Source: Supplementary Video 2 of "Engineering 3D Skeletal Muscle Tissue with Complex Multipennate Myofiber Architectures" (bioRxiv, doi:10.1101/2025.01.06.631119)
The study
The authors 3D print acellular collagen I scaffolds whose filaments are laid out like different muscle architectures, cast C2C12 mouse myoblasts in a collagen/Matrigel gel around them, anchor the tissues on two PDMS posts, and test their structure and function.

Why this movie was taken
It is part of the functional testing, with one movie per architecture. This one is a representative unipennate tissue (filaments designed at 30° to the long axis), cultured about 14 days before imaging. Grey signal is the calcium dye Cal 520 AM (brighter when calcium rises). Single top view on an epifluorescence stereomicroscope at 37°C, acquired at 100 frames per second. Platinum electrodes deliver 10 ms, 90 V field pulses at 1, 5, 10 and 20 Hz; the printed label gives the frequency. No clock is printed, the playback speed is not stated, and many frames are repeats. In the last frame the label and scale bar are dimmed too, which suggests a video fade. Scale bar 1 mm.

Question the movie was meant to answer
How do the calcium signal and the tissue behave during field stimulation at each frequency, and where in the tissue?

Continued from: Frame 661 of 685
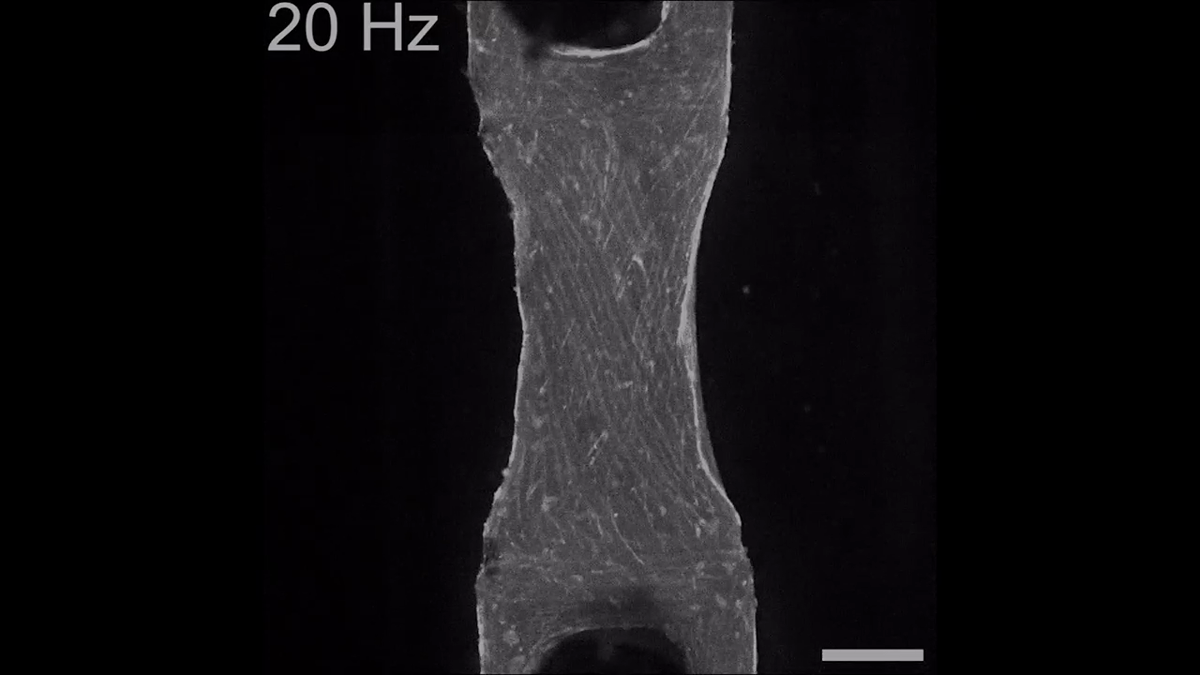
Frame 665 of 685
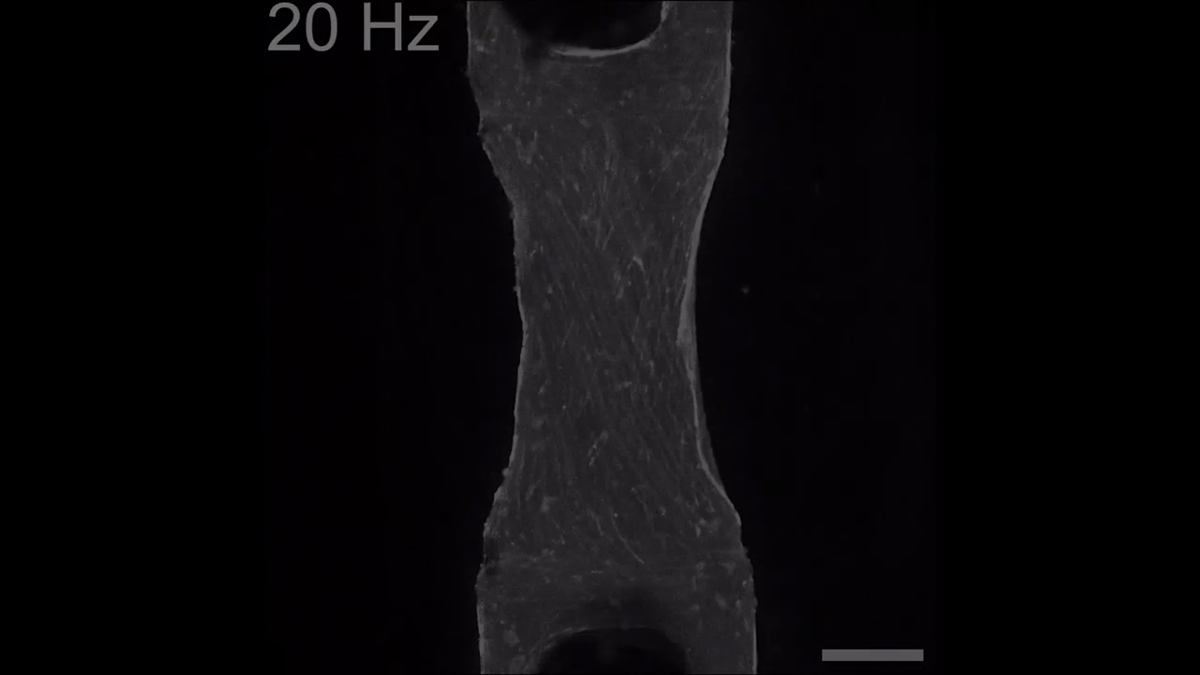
The myotubes show no new calcium release or recovery in this interval, and the further darkening is the video fade. The label, scale bar and compact cells dim along with the tissue. The parallel 30° waist fibres, the short opposite-slanting pair in the lower waist and the curved fibre near the lower post fade together and keep their pattern. The mid-waist edge bundle stays broad rather than thinning to its beaded resting line, so the fibres probably still held calcium above rest when usable signal ran out. A small fall could be hidden, and the fade may be running over a held image.

The 20 Hz recording therefore ends without a visible return to rest, in contrast to the near-complete recovery between 1 Hz responses. That fits release keeping pace with SERCA at short pulse intervals. The shoulders stay about 48–49 µm closer than at rest, so the sustained shortening persists as far as it can be followed, and its relaxation is never seen.

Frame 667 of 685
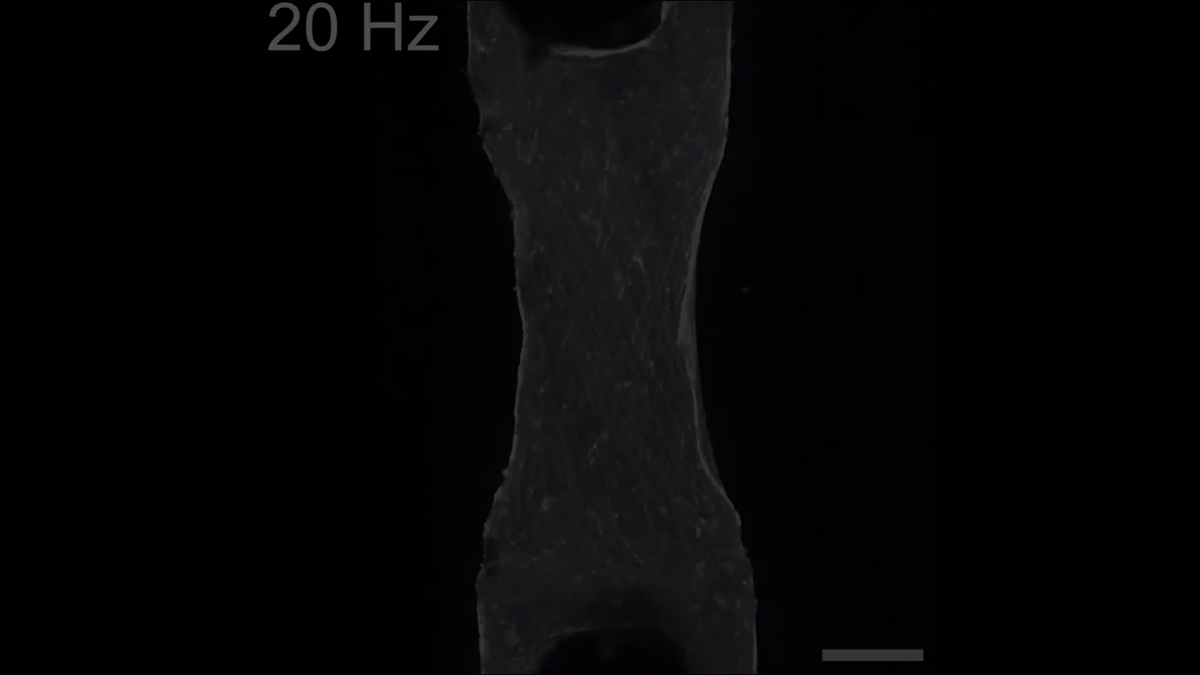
The myotubes show no calcium event that can be separated from the video fade, so their physiology is effectively unchanged over these two frames. The label, scale bar and non-responsive compact cells darken along with the tissue. The mid-waist edge bundle keeps its broad outline. The finest 30° waist fibres and upper shoulder strands sink into the background, but faint structures are lost first in any fade, so this is not evidence that SERCA has cleared their calcium.

The sustained 20 Hz elevation therefore still has no visible end, and recovery after it remains untested. The shoulders and landmark cells hold the shortened position they reached early in the train, so the contraction also has no visible end, although a held image under the fade would look the same.

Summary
C2C12 myotubes turn field pulses into calcium release from the sarcoplasmic reticulum, and the tissue shortens against its posts each time. In the 1 Hz recording, five responses about 30 frames apart (93, 123, 153–155, 183–185, 215) light the tissue from post to post without a wavefront. Calcium nears rest within about 0.2 s, and each response draws the shoulders together by about 17–18 µm. A smaller second rise follows about eight frames after each onset.

At 5 Hz (247–385), calcium cycles about every six frames, falling only partly toward rest, and shortening rises to 20–42 µm with clear ripple. At 10 Hz (from 407), calcium ripples between about half and four fifths of its early elevation, while shortening is almost smooth at 40–50 µm. At 20 Hz (from 565), calcium is nearly fused and sags by about a quarter, yet shortening holds near 48 µm until the fade. The movie thus shows twitch, unfused tetanus and nearly fused tetanus.

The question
The movie answers most of it. The oblique waist myotubes, free edges and post rims respond together at every frequency (93, 247, 407, 565), most brightly along the edges. Clearance becomes less complete as the interval shortens, and force fuses at a lower rate than calcium: shortening is about 18 µm at 1 Hz, 20–42 at 5 Hz, 40–50 at 10 Hz and 42–51 at 20 Hz, or roughly 0.3–0.4% rising to 0.7–1.1% of tissue length. The ends move toward each other while mid-waist barely moves. The authors' parallel tissue shows the same order of calcium ripple: large at 5 Hz, smaller at 10 and nearly absent at 20. Regular spacing at 1 and 5 Hz indicates near-real-time playback. Display scaling differs between recordings, so calcium amplitudes cannot be compared. Pulses are unmarked, single 10 and 20 Hz pulses are not resolved, and relaxation after a train is never shown. Twenty hertz need not be maximal: other C2C12 tissues peaked at 35 Hz (PMC9421439).

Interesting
Shortening stays almost constant at 20 Hz while Cal 520 loses about a quarter of its rise (569–657). Calcium may exceed what the myofilaments need, or the dye signal may bleach. The mismatch is certain, the cause is not. Ratiometric calcium with post-force readout, and unpaced bleaching controls, would separate them.

After each 1 Hz pulse, both edges or the brightest edge and a changing subset of waist fibres brighten again (101, 131, 161, 191, more weakly 223). The fixed delay makes an afterdischarge likely, perhaps from long 10 ms pulses or slow repolarisation. The edge bundle also flashes without a pulse (83, 89, 203, 241) but is silent before 10 and 20 Hz. Shorter pulses, unpaced recordings and tetrodotoxin would test both.

Compact bright cells barely respond while neighbouring myotubes do (93, 323, 565). They are probably unfused myoblasts or dying cells lacking excitation–calcium coupling; confidence is fairly high for the weak response, low for identity, and dye saturation could hide transients. Viability dyes, myosin staining and caffeine would distinguish these.

